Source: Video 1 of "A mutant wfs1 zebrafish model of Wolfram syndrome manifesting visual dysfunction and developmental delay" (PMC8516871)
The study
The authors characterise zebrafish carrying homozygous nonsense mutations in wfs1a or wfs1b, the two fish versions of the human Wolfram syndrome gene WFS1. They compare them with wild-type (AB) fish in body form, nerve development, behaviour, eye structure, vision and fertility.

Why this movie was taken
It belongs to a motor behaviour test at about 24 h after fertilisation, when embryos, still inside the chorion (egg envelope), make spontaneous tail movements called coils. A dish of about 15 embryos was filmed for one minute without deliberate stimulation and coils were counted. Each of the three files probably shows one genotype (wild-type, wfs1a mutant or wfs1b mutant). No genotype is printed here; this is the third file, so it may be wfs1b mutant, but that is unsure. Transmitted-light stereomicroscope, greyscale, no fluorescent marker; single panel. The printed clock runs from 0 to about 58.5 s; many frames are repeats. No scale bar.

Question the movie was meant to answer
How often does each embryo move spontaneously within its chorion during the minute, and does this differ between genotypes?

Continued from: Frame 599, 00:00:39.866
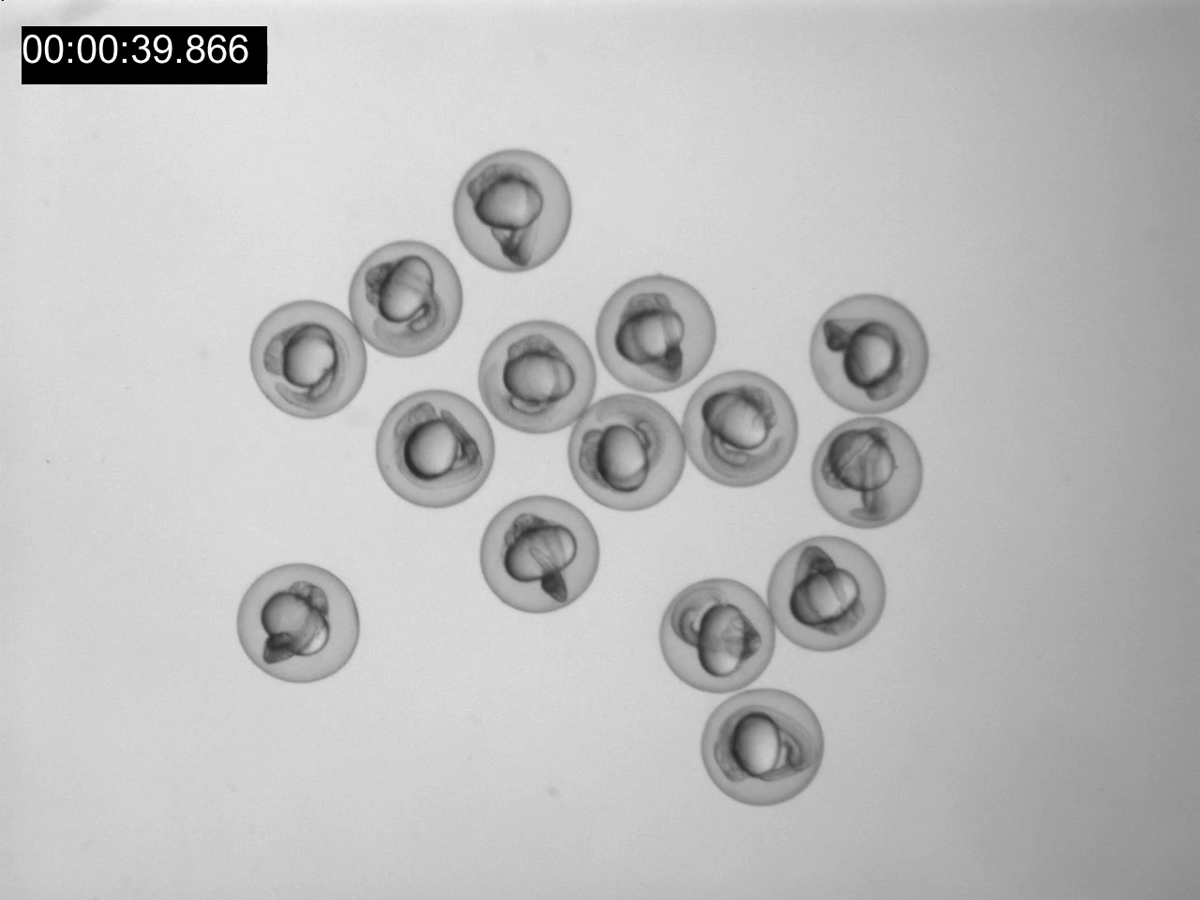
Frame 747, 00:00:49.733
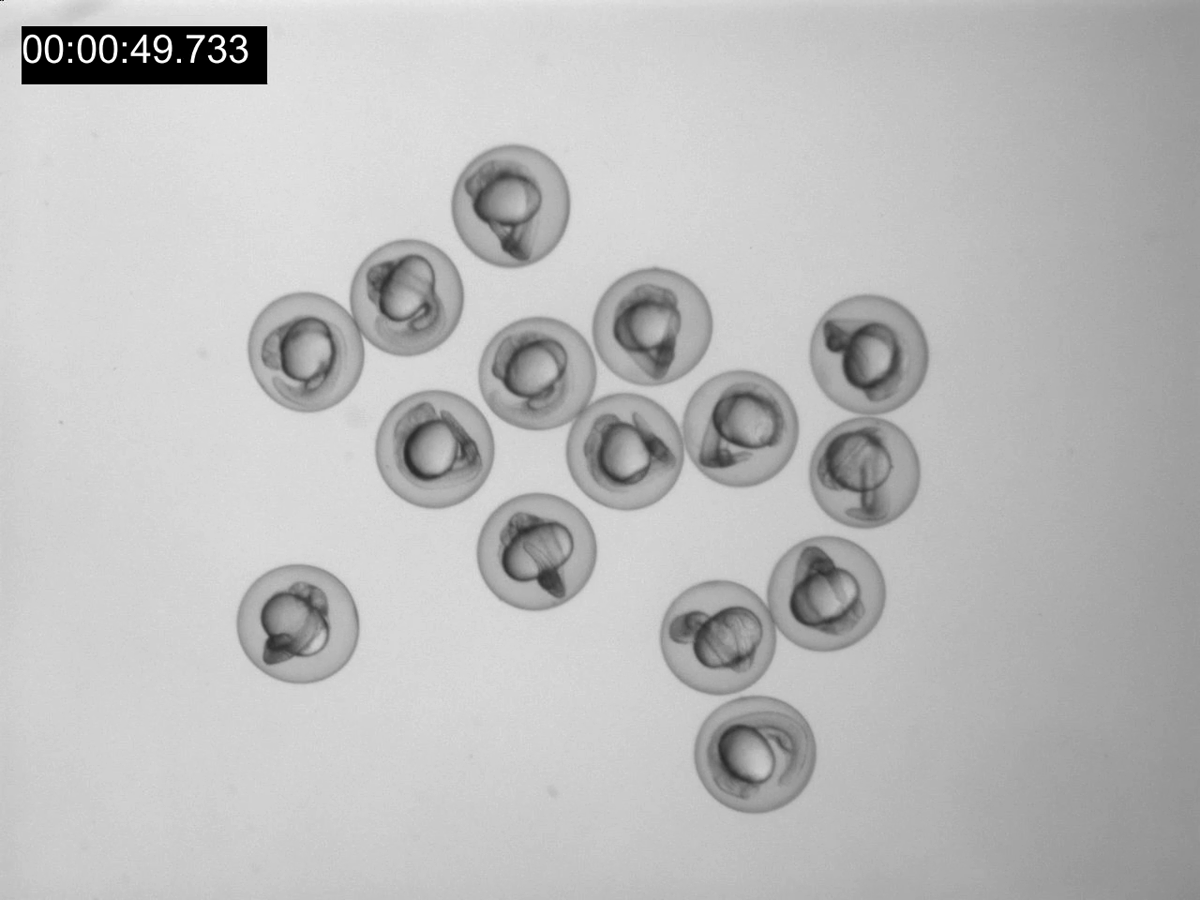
Motor activity comes at the two ends of this interval, with a quiet stretch between, and two embryos are coiling at once as it closes. From 40 to 43.5 s four embryos coil. The upper central embryo bends near 40 and 42.8 s, the second movement undoing the first, so it ends almost as it began; the upper one of the central group and the lowest embryo also coil twice, and the right-central embryo swings its tail back out. For almost five seconds after that the dish is nearly silent, with only a small roll of the central embryo near 46.2 s. With few embryos and pauses of many seconds, such a gap can arise by chance.

The central embryo's tail then flicks near 48.5 s. After a short pause it begins to unfold at about 49.3 s, swings outward by 49.6 s and draws in against the body 133 ms later, so two motor bursts about a second apart are likely. The lower right embryo, still since about 22 s, starts a bend at 49.3 s and its tail changes shape throughout the last 0.4 s, compatible with a coil of about a second. Their chorions do not touch, and most embryos stay still, so the overlap is probably chance between independent pacemakers.

Six embryos coil here against eight in the previous ten seconds, too small a difference to show declining excitability or a genotype effect.

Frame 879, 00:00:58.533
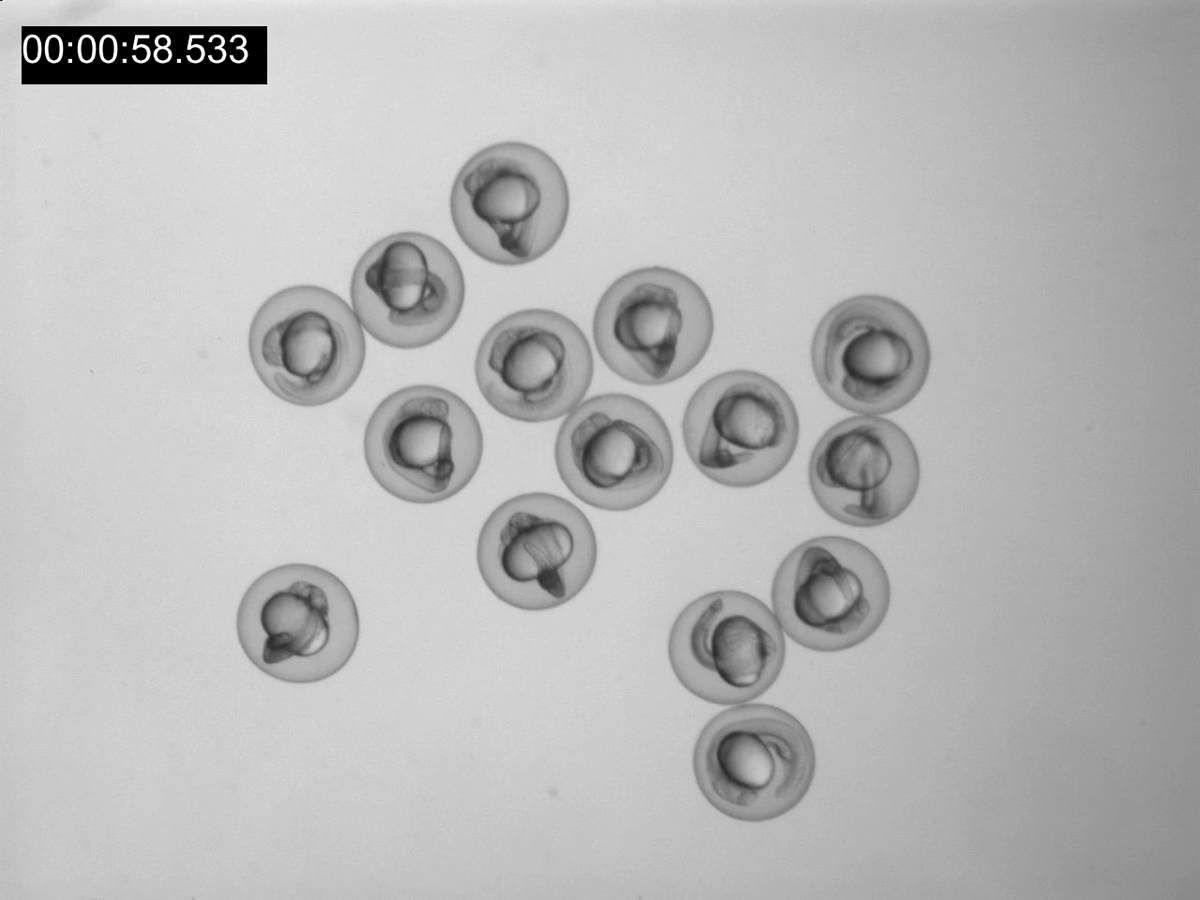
Spinal motor circuits are still active as the minute ends: the upper left embryo makes a pair of coils, and four others rest in new postures. The upper left tail, curled until about 56.9 s, is thrown out in a first coil by 57.3 s. About a second after the first, a second bend draws the tail in along the yolk by 58.27 s and curls it against the body by 58.40 s. Two fast bends in close succession suit bursts from the spinal circuit like those of a double coil, with axial muscle probably still contracted or just relaxing at the end.

The central embryo finishes the coil under way at 49.7 s, the lower right one bends again near 51.2 and 54.1 s, the left-central one near 53.1 and 54.9 s and the upper right one near 54.1 s; all then settle. A slight jolt moves the whole dish at about 52.5 s, so the coils just after it may not be strictly spontaneous. The lower right chorion also moves, partly with this jolt and partly around its embryo's coils, and its lowest neighbour's chorion shifts while that embryo is still, which is passive displacement.

The other ten do not coil. Motor output therefore persists throughout the minute, but any Wfs1 effect needs counts compared with wild type.

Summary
In day-old zebrafish, other work shows that electrically coupled spinal interneurons and motor neurons fire periodic one-sided bursts, which bend the axial muscle without needing the brain; gap junction block stops single coils, whereas glutamate and glycine blockers do not [PMC8492062]. Here, two embryos are still settling in the first 0.4 s, probably after earlier coils, and none starts a new one. Over the minute every one of the fifteen embryos coils at least once, and fourteen end up in a clearly new trunk posture at some point, so motor output reaches muscle across the clutch. A typical bend peaks in about a quarter of a second and the body settles over roughly another second.

Activity is uneven in time. Five embryos coil in the first ten seconds, eleven between 20 and 30 s, and almost none between 43.5 and 48.4 s. Chorions stay in place until their own embryo or a neighbour becomes active, then often creep on while the embryo lies still, so coils may start the displacement but much of it is passive.

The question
The movie answers the first part. The fifteen embryos make about 58 coils in 58.5 s if bends within about a second count as one, or about 65 if counted separately. That is roughly four per embryo per minute, ranging from one to seven. The lower right embryo is the most active, with abrupt bends near 10.4, 12.5, 15.1, 20.9, 49.3, 51.2 and 54.1 s. The embryo apart from the others, at the lower left, coils once, near 21.5 s, and returns almost to its old posture. A slight jolt of the dish near 52.5 s means that the few coils just after it may not be spontaneous.

The movie alone cannot say whether genotypes differ. Counted in the same way, the first two dishes give about 3 to 4 and about 2 coils per embryo per minute, so this dish is not less active than either. None has a printed genotype, each is a single dish, and the embryos in the first dish have longer, freer tails and look older. Coil rate falls with age over these hours in other work, so stage could explain part of the difference.

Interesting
Coils come in bouts. Of the 48 intervals between successive bends of the same embryo, 29 are about 3 s or shorter, while 11 exceed 10 s; thirteen of the fifteen embryos show at least one short interval. The lower right embryo coils four times, pauses for 28 s, then coils three more. Embryos of this age are known to make double coils, with successive bends to opposite sides. Some short pairs here may be double coils, because the tail swings out and then back, but the side cannot be read. I am confident of the clustering and unsure of the cause. Filming dechorionated embryos from above, with and without glutamate receptor block, would test it.

Coils that leave no trace are common enough to matter. The lower left, top, right-edge and upper central embryos each coil and then return nearly to the earlier posture, so still images would undercount.

The lower left embryo is the least active. It may be slightly older or younger, less excitable, or simply in a long pause, as one minute is short compared with pauses of up to half a minute. Longer recordings, staging by somite number and touch responses would separate these.

Coils often leave bodies in new, stable orientations. Yolk and chorion probably constrain where relaxed muscle settles, so posture may record the last coil's strength or side. Confidence is moderate for the resettling and low for the cause. Comparing dechorionated siblings, and embryos with muscle contraction blocked to measure passive rolling, would test it.

